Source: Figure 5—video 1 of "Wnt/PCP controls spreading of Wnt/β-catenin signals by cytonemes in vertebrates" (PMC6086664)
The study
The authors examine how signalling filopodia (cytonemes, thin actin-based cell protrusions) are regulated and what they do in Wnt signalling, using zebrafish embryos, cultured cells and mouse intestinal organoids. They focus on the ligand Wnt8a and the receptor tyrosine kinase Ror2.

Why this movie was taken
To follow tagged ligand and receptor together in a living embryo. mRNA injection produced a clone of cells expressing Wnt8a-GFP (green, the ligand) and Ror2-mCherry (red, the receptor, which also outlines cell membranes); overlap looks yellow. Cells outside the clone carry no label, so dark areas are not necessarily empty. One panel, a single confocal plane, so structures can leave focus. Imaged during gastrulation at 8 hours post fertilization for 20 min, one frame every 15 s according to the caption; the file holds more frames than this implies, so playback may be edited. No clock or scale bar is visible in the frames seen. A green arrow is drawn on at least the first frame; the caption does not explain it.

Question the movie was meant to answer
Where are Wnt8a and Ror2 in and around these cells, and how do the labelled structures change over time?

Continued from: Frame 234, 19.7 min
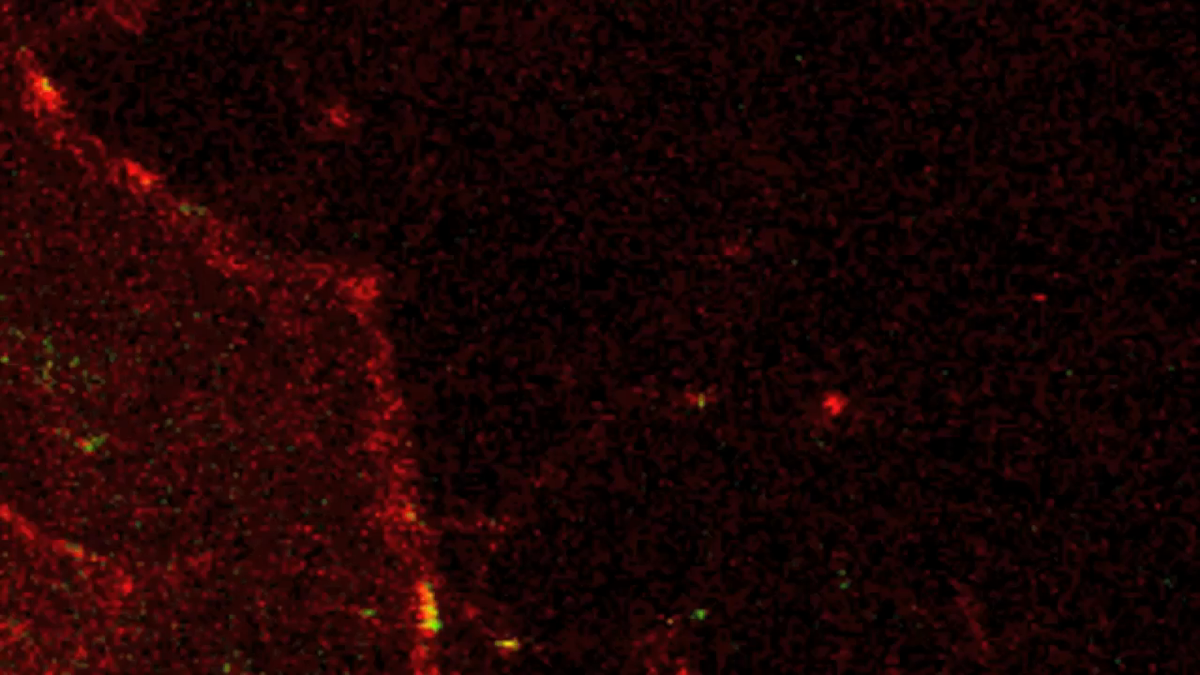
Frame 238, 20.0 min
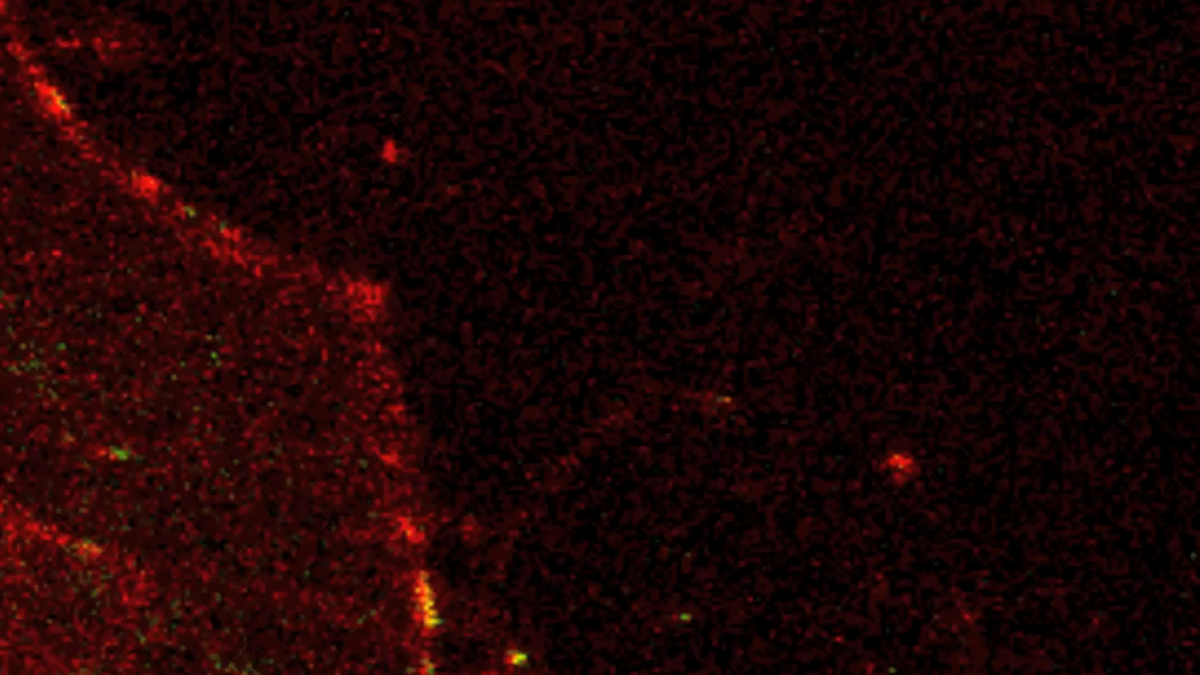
The source cell still holds its third cytoneme at the end of the recording. A faint, shallow Ror2-labelled arch runs, with small gaps, from near the membrane to the Wnt8a-Ror2 cluster, so the link has outlasted the dimming of its label. The cluster edges slightly outward, consistent with slow growth or further straightening, but there is only one new image here and the membrane also shifts a little.

The transferred Ror2 patch moves away from this tip and the source cell, still without detectable Wnt8a. Endosome transport inside the unlabelled neighbour would fit, though movement of the neighbour itself cannot be excluded. No second delivery is visible.

Nearby, the double-positive membrane patch persists, and the second cytoneme's compact cluster also edges outward, so ligand and receptor are still gathered at the surface and on protrusions. Together, the sequence supports co-transport of Wnt8a and Ror2 on cytonemes and probable transfer of one cluster, while uptake and signalling in the neighbour remain inferred.

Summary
Wnt8a diffuses poorly, so its source cell can carry it out on cytonemes, thin actin-based protrusions. Here Wnt8a and Ror2 cluster on the source-cell membrane and on these protrusions. Times follow playback, which includes long held images; only 43 different images are shown, about 10.5 min if each is 15 s apart.

From 3.1 to 9.4 min, the corner cytoneme carried a Wnt8a-Ror2 cluster outward on a flexible shaft, while a second cytoneme extended and shortened independently. The authors label contact with another cell at 9.4 min. A double-positive punctum crossed the cytoplasm, reached the membrane by 9.6 min and stood clear of it by 10.4 min; by 14.6 min it rode a visible shaft as a third cytoneme. By 12.2 min the corner shaft had fragmented and its cluster had jumped outward, probably severed and captured. Three images later (14.6 min), labelled as endocytosis, Wnt8a vanished from this cluster in one step while Ror2 stayed bright, and the Ror2 patch then wandered until 20.0 min. The second cytoneme had shortened by 16.1 min, then partly re-extended, while the third was still attached at the end. Actin, the neighbour's membrane and signalling were not labelled.

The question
The movie answers this partly. Its answer on location is clear: Ror2 lines the source-cell membrane and cytoneme shafts, whereas Wnt8a is mostly punctate and often overlaps Ror2 at the membrane, inside the cell and at or near cytoneme tips (0.0, 5.1 and 10.4 min). Some Ror2 spots lack detectable Wnt8a. Some Wnt8a spots lack clear Ror2, including one that probably left the source-cell membrane near 5 min and can be followed outward, with two brief gaps, to the end. Change over time is also clear, as cytonemes extend, bend and retract with their clusters. Transfer is probable rather than proven: the shaft breaks at 12.2 min and does not return at 14.6 or 15.4 min. Contact and endocytosis rest largely on the authors' labels, and the movie does not show whether Ror2 causes cytoneme growth.

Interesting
First, the transferred cluster loses detectable Wnt8a but keeps Ror2 (14.6 to 20.0 min). GFP may be dimming in an acidifying endosome, or ligand and receptor may separate. I am confident of the loss, but not of its cause: it took one imaging step, and EGFP usually keeps some light at pH 6.0-6.5 (PMC4207750). An acid-tolerant Wnt8a tag, endosome markers and blocked acidification would distinguish these.

Second, Wnt8a may leave in two forms: with Ror2 on a severed tip, and alone. Handover of a ligand-Ror2 complex has been reported for Wnt5b in zebrafish (PMC10764289), whereas released Wnt8a puncta mostly lacked the donor's membrane marker (PMC3888416). My confidence is moderate for the first form and lower for the second, since its spot is faint. Labelling the neighbour's membrane, imaging in three dimensions and placing a signalling reporter in receivers lacking their own Ror2 would test both.

Third, an internal double-positive punctum appears to become the third cytoneme's cargo (5.7 to 14.6 min), so vesicle delivery may help decide where a loaded protrusion starts. My confidence is moderate: the path is continuous, but a single plane cannot exclude a punctum passing above or below the cell, and other membrane clusters persisted without outgrowth. Fast volumetric imaging with actin and vesicle markers, plus blocked secretion or recycling, would test whether arrival precedes and triggers outgrowth.

